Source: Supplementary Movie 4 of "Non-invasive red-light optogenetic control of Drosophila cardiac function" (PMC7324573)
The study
The authors express light-sensitive opsins in the fly heart, shine red light through the intact animal, and image the heart at the same time with optical coherence microscopy (OCM, label-free, near-infrared), at several developmental stages.

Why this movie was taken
It is the adult example of a fly expressing ReaChR, a red-shifted excitatory opsin, in the heart (UAS-ReaChR; 24B-GAL4). A 617 nm LED spot covering the whole heart tube delivers a train of pulses at 10.5 Hz for part of the recording. Top: greyscale OCM cross-section labelled "Adult"; brightness is back-reflected light, not fluorescence. The method images the anterior heart in adults; no label marks the heart in the frame. Scale bars 20 µm in both directions. Bottom: a plot drawn as the movie runs, "Dimension-Z (µm)" (black, apparently heart size in depth; red marker at the current point) against time, 0 to 10 s. Red vertical bars mark the light pulses. Acquisition was about 130 frames per second; many movie frames are repeats.

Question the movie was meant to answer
What does the adult heart's beating do before, during and after the red-light pulses?

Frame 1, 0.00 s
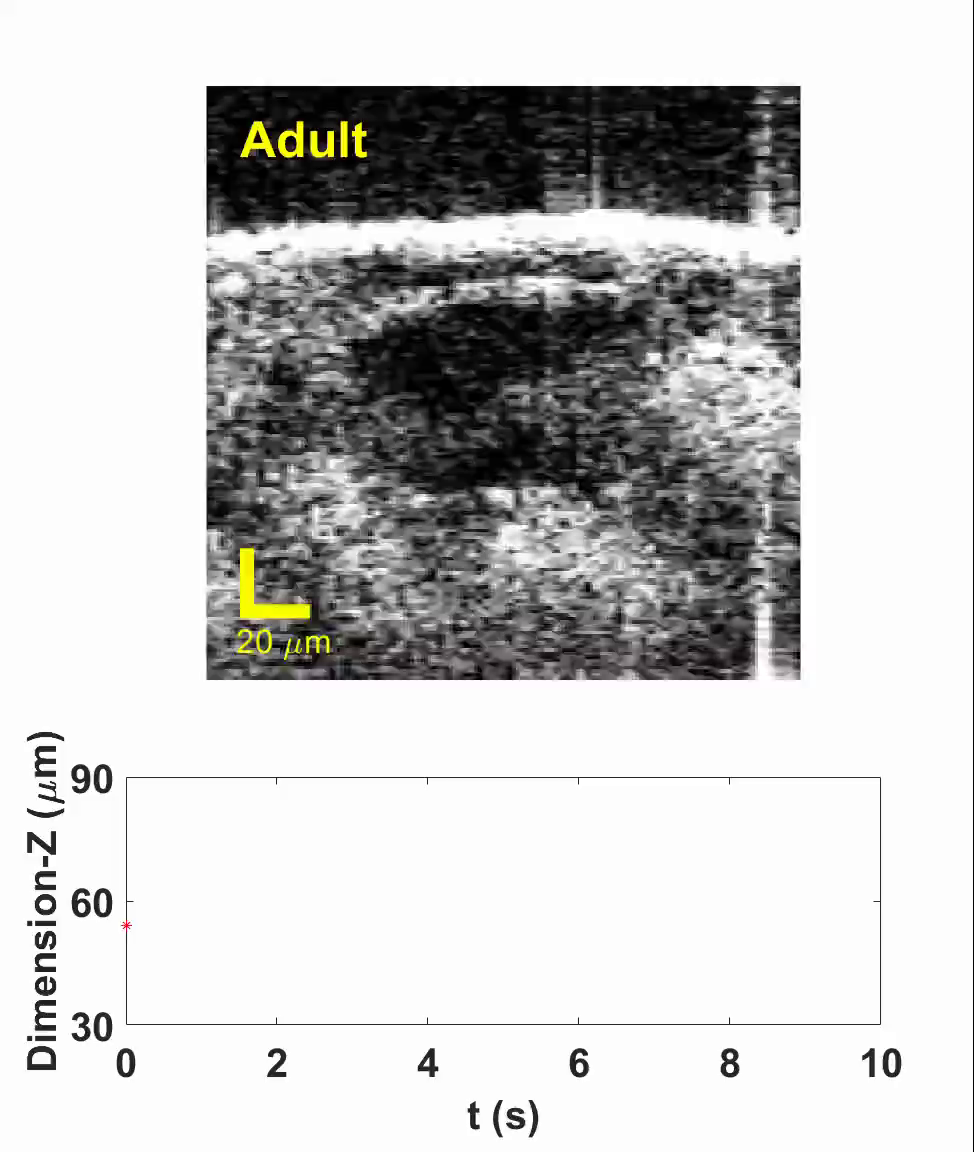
The adult fly's heart is a muscular tube just under the dorsal cuticle, its wall a thin layer of contractile cardiomyocytes with longitudinal muscle beneath. It is known to be myogenic: the cardiomyocytes depolarise spontaneously, calcium enters, and the wall squeezes hemolymph along the tube. Nerves and hormones adjust the rate. Between beats the wall relaxes and hemolymph refills the lumen through valved openings called ostia.

Here 24B-GAL4, a mesoderm and muscle driver, puts ReaChR into the cardiomyocytes and probably into other muscles too. ReaChR is a light-gated cation channel, so each 617 nm pulse should let positive charge in and depolarise the cells. The test is whether pulses at 10.5 Hz can override the heart's own pacemaker, with one contraction per flash.

At this moment the heart is unstimulated, since no pulse is marked. The large, weakly scattering space below the bright cuticle is most likely its lumen filled with hemolymph, roofed by a thin reflective layer that is probably the dorsal heart wall; the brighter tissue around it may include fat body. The chamber is open, at about 54 µm deep on the plot, but one frame cannot say whether it is filling, emptying or at rest, so the intrinsic rhythm is still unknown.

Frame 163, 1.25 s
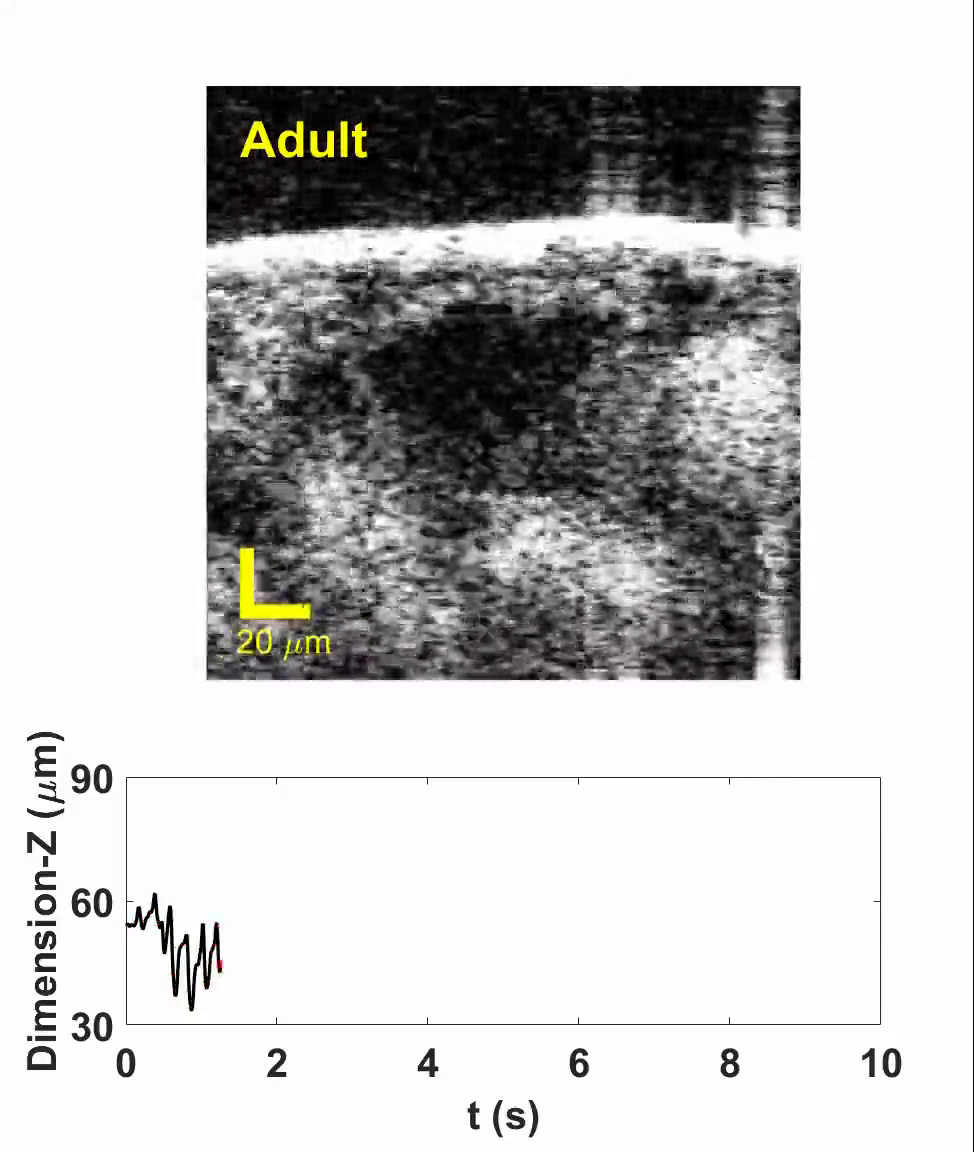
The heart is beating on its own pacemaker, with no light pulse marked yet. Six squeezes, 0.19-0.23 s apart, give just under 5 beats per second, so the coming 10.5 Hz train will ask for about twice the intrinsic rate.

Each beat has a fast and a slow phase. The side walls draw in over about 0.05 s, taking the lumen from some 70-78 µm wide to about 40 µm and cutting its area by roughly half; it then widens over the rest of the cycle. The fast phase fits near-synchronous cardiomyocyte depolarisation and calcium entry; the slower one fits calcium removal, elastic recoil and refilling with hemolymph. In the current frame depth is near 43 µm, just after the sixth squeeze.

The plotted depth changes by only a few micrometres in the first two beats and by 10-20 µm from about 0.6 s. The sideways squeeze is already strong in those first beats, so the contractions are not simply gaining strength. The depth trace probably misses much of a beat that runs mainly sideways, and wall tracing may add to the unevenness.

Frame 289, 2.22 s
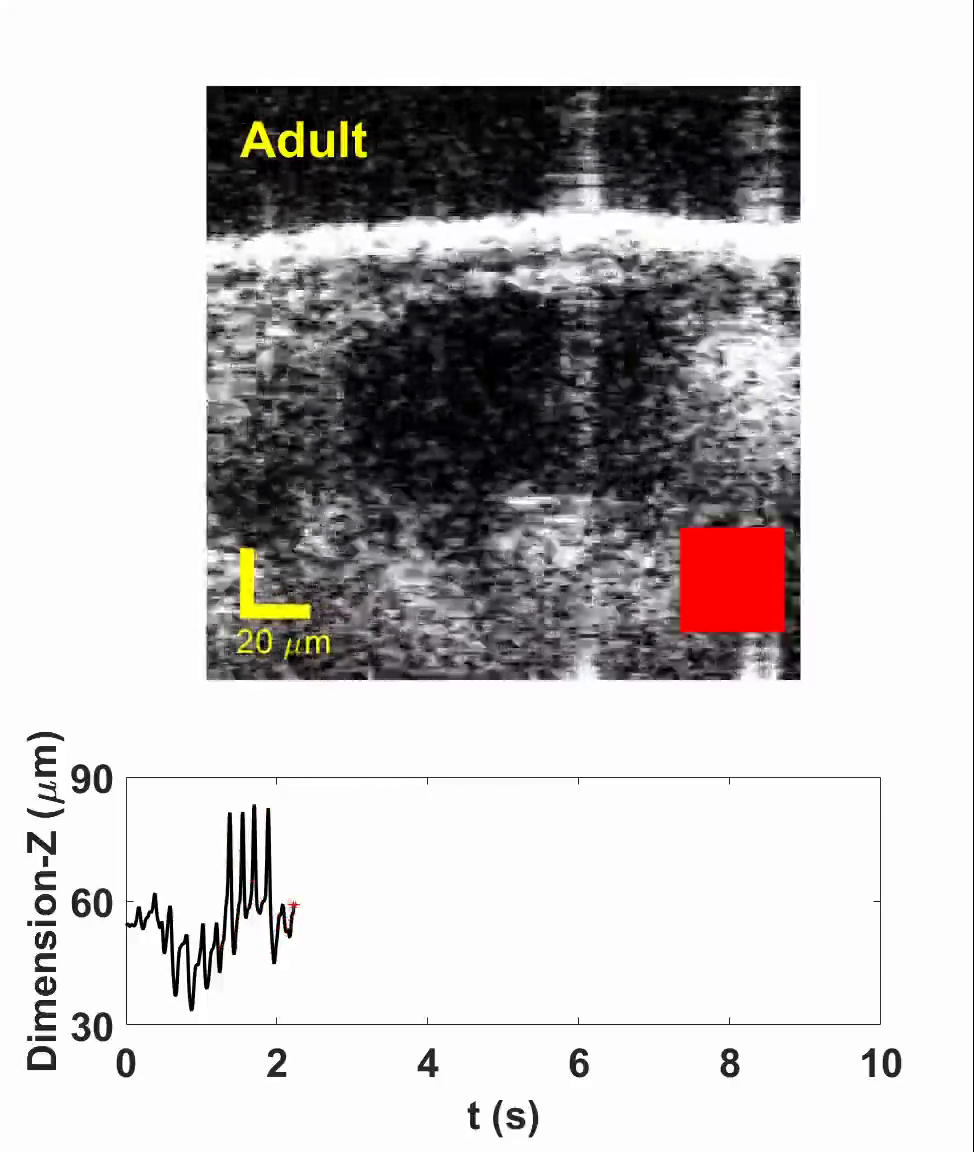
The heart is still on its own pacemaker through almost all of this interval, and it has sped up. Five squeezes come 0.16-0.19 s apart, between 5.4 and 6.2 beats per second, against just under 5 before, so the spontaneous rate drifts without any light. The first pulse marker appears only in the current frame.

Four of these cycles carry tall depth peaks near 82 µm that collapse by about 25-35 µm. Each peak comes at the end of filling, with the lumen still broad, and the side walls draw in within the next 20-50 ms. The tall values probably exaggerate filling, because lumen area is only about a tenth to a fifth larger than in earlier beats and the traced depth may include dark space beneath the floor.

The next beat spans under 10 µm in depth, yet its squeeze is as complete as any, cutting lumen area to less than half. Timing and sideways narrowing are therefore better evidence than depth.

The pulse arrives with the lumen fully open and depth back up to about 59 µm. ReaChR should now be depolarising the cardiomyocytes, but no response can be judged yet.

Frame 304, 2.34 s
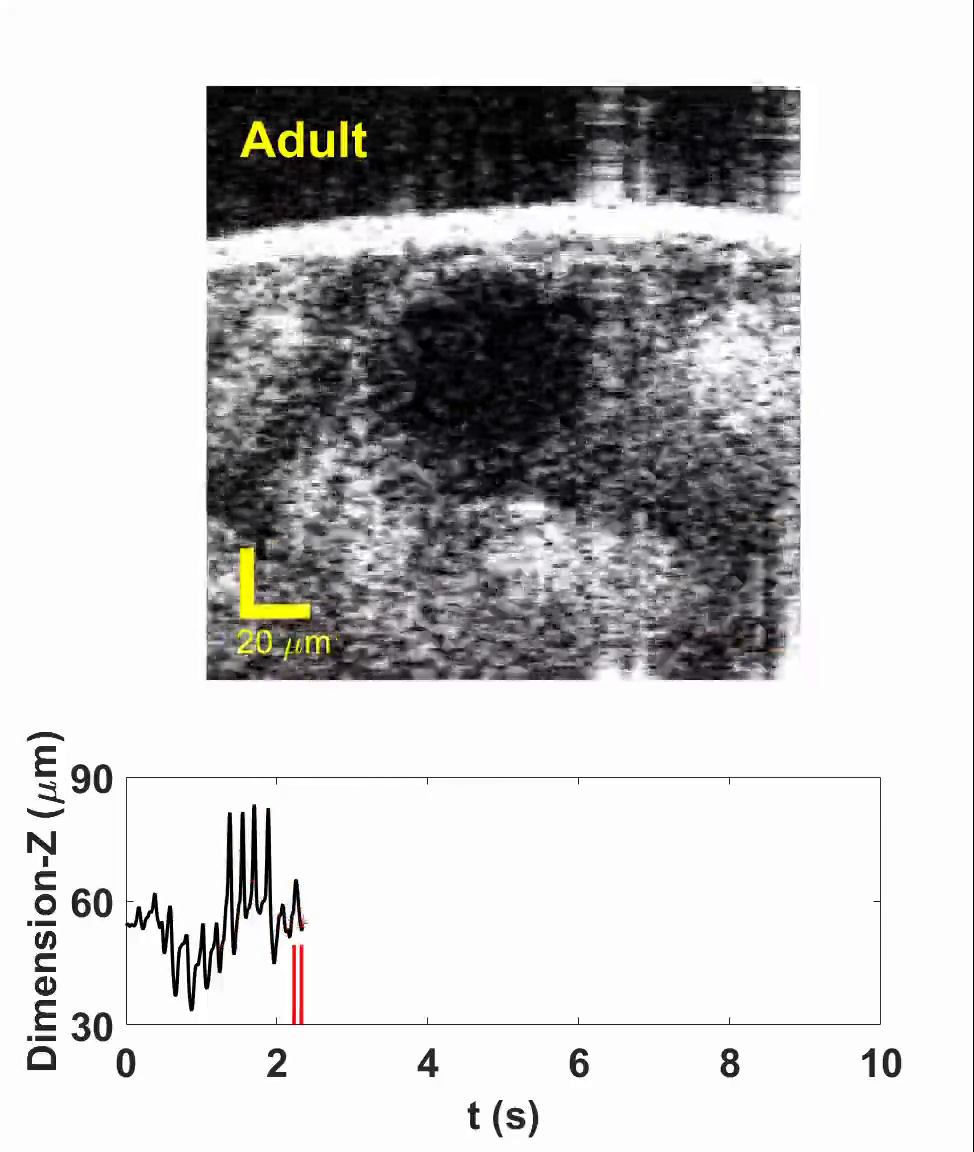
The heart contracts just after the first flash, and the squeeze is mainly sideways. The broad lumen first grows taller as its roof moves up under the cuticle, lifting depth briefly to about 65 µm, then narrows to a slim core by about 45 ms as depth falls to about 53 µm. A depth peak therefore marks the onset of contraction.

ReaChR-driven depolarisation, followed by calcium entry and cross-bridge force, could act this quickly. But the squeeze falls about 0.17 s after the last spontaneous one, just when the heart's own pacemaker was due, so one beat cannot show capture.

The body wall responds too. Within 25 ms of the flash the cuticle starts to rise, and it lifts about 4-5 µm before dropping part of the way back. It stayed still during the spontaneous beats, so the heartbeat alone is unlikely to move it. ReaChR in abdominal muscles is a plausible cause, but a startle movement would also fit.

The second flash comes about 0.1 s after the first, as the lumen begins to widen. By the current frame it is wider, near 54 µm deep. A contraction now, well ahead of the intrinsic schedule, would be stronger evidence of pacing.

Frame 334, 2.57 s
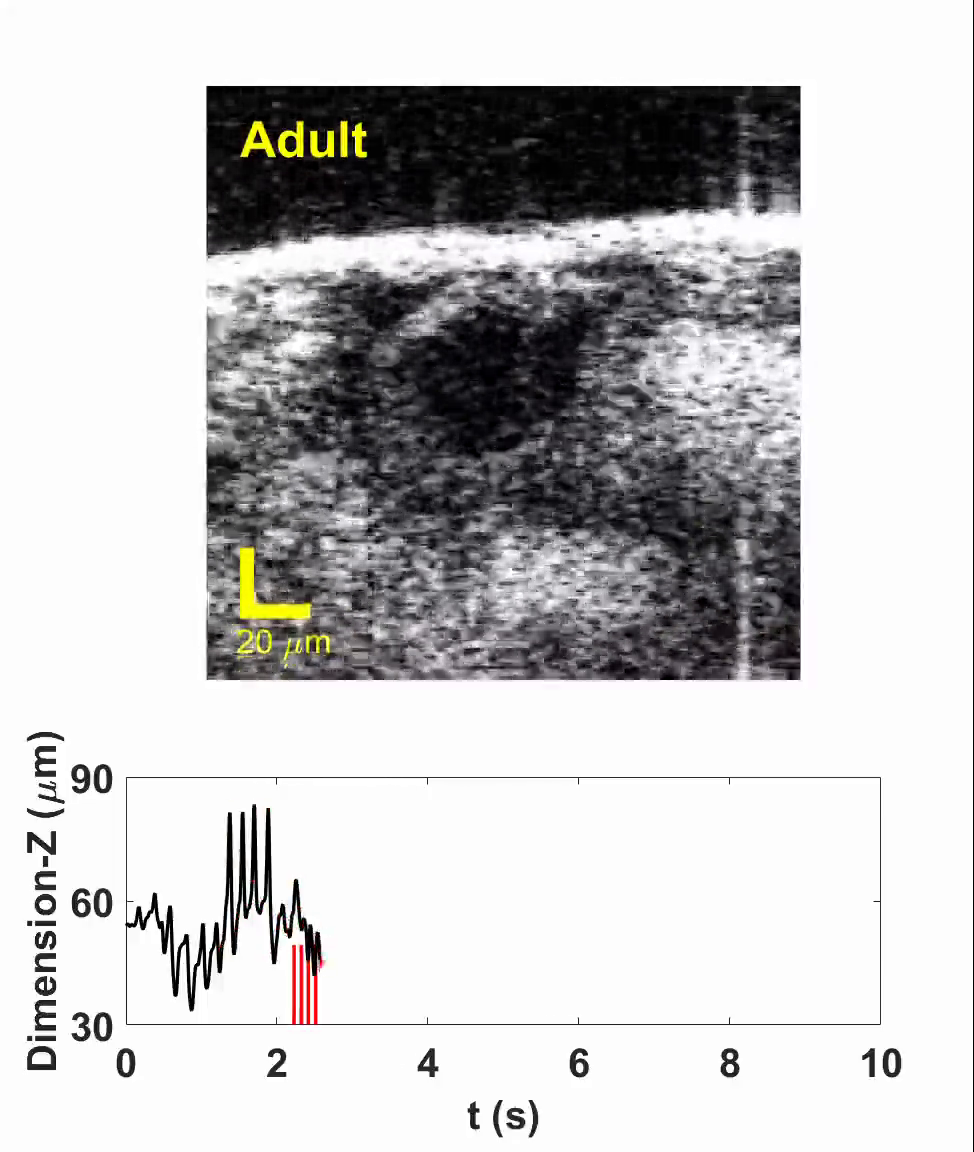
The heart now appears to be following the light. After flashes two, three and four, the lumen narrows once per flash, within about 40-65 ms, and widens again between squeezes. Depth peaks about 0.09 s apart, matching the pulse spacing and well ahead of the roughly 0.17 s pacemaker schedule. This supports ReaChR depolarising the cardiomyocytes early enough to trigger each beat, though three cycles are too few to establish stable capture.

The body wall is moving as well. The cuticle has sunk several micrometres, passing its level before the light, and its smooth arch flattens and begins to dip above the heart. Contraction of body-wall muscle carrying ReaChR is the likely cause, but a whole-body twitch would look similar. It shifts the heart within the imaging plane, so the smaller depth swing, about 8-12 µm, cannot be read simply as a weaker beat. Less time for calcium removal and refilling would also reduce it.

The lumen is broad but flattened at two depth minima, so low depth does not by itself mark the end of contraction. In the current frame it is compact in both directions, near 45 µm deep, which fits a squeeze after the fourth flash.

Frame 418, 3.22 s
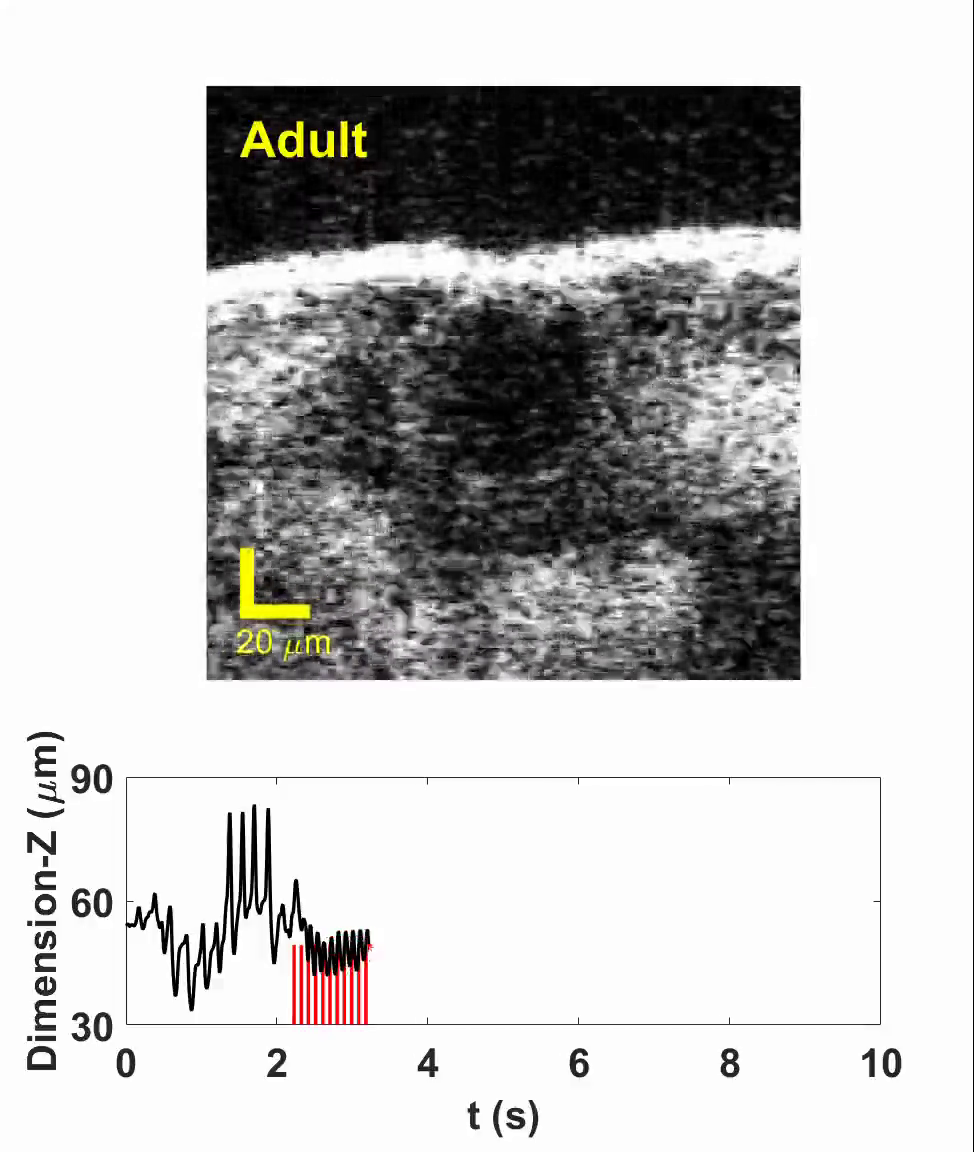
The heart is now firmly locked to the light. All seven further flashes are each followed by one squeeze, spaced about 0.095 s apart, with no skipped or extra beat and no return to the roughly 0.17 s pacemaker rhythm. ReaChR probably depolarises the cardiomyocytes to threshold before their own pacemaker can, and they recover excitability within each interval.

The lumen widens and flattens late in the interval and is broad around the flash. It then deepens, its roof moving up under the cuticle, and is narrowest about 50 ms after the flash, as in the current frame (near 49 µm and falling). The side walls draw in here as in spontaneous beats, so this is a heart contraction, not merely tissue shaking.

The body wall also bobs once per flash, by about 3 µm, though it was still during spontaneous beats that squeezed the heart at least as hard. It continues to sink and now dips clearly above the heart. Flash-driven body-wall muscle probably moves it, and this motion adds to the plotted depth. Depth holds between about 42 and 53 µm, so the faster rhythm is stable, not fading.

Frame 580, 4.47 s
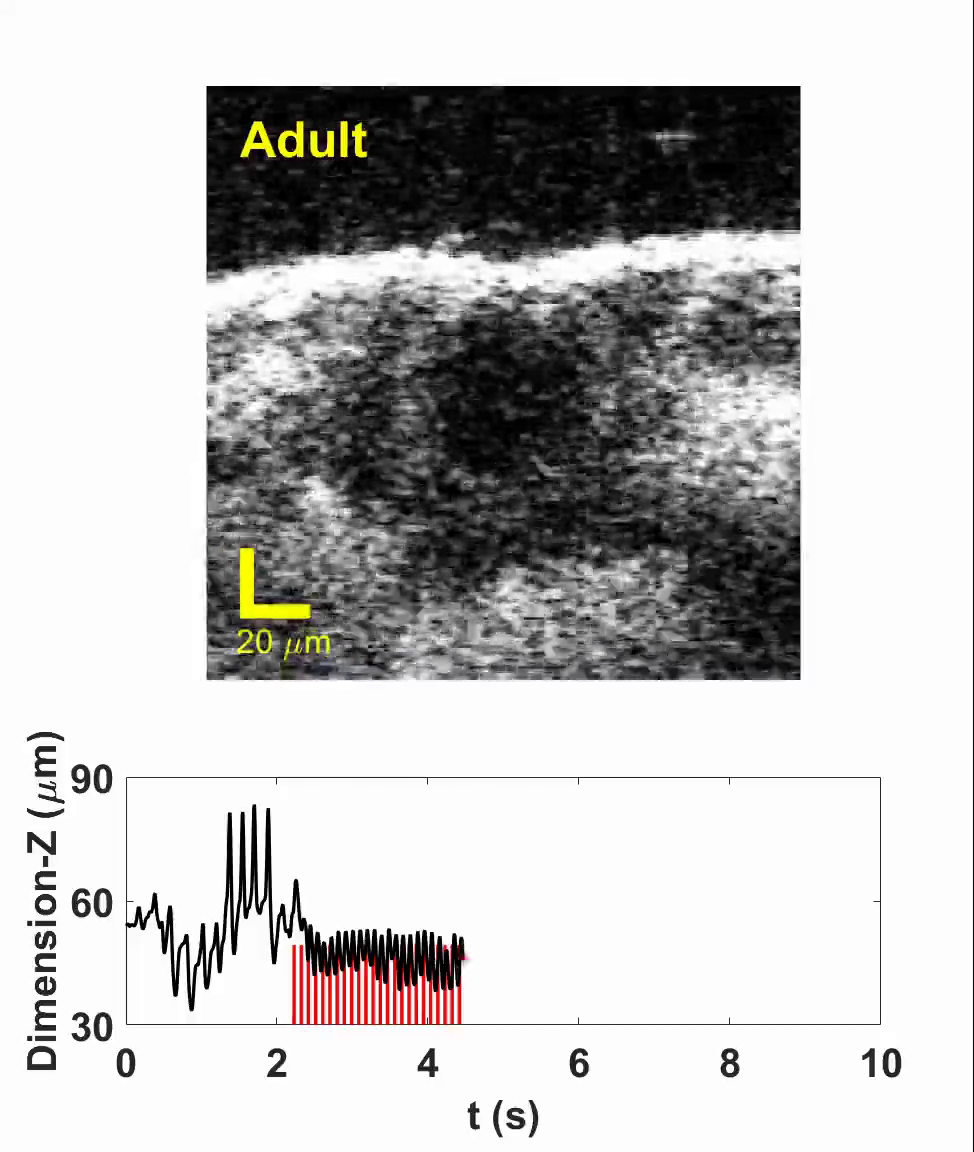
The heart keeps beating once per flash through about 13 more pulses, so ReaChR has now held it near 10.5 beats per second for over 2 s. The side walls draw in after every flash and no beat drops out, so the cardiomyocytes probably still recover enough excitability, and clear enough calcium, before each next depolarisation.

The lumen is broad and flat before the next flash, still broad during it, taller beneath the cuticle just after, then narrow about 50 ms after the flash, as in the current frame (near 46 µm).

From about 3.4-3.6 s the depth minima sink from about 42 to 38-40 µm while the peaks stay near 50-53 µm, so the swing is no longer as steady. Neither a stronger squeeze nor fuller relaxation explains it well: the lumen is slightly smaller at both ends of the beat, about 64 µm wide when relaxed and 44 µm when squeezed, against 68 and 48 µm earlier in the train. The body wall still bobs by about 2 µm per flash and stops sinking only at about 3.8 s, so tissue motion or wall tracing may enlarge the plotted swing.

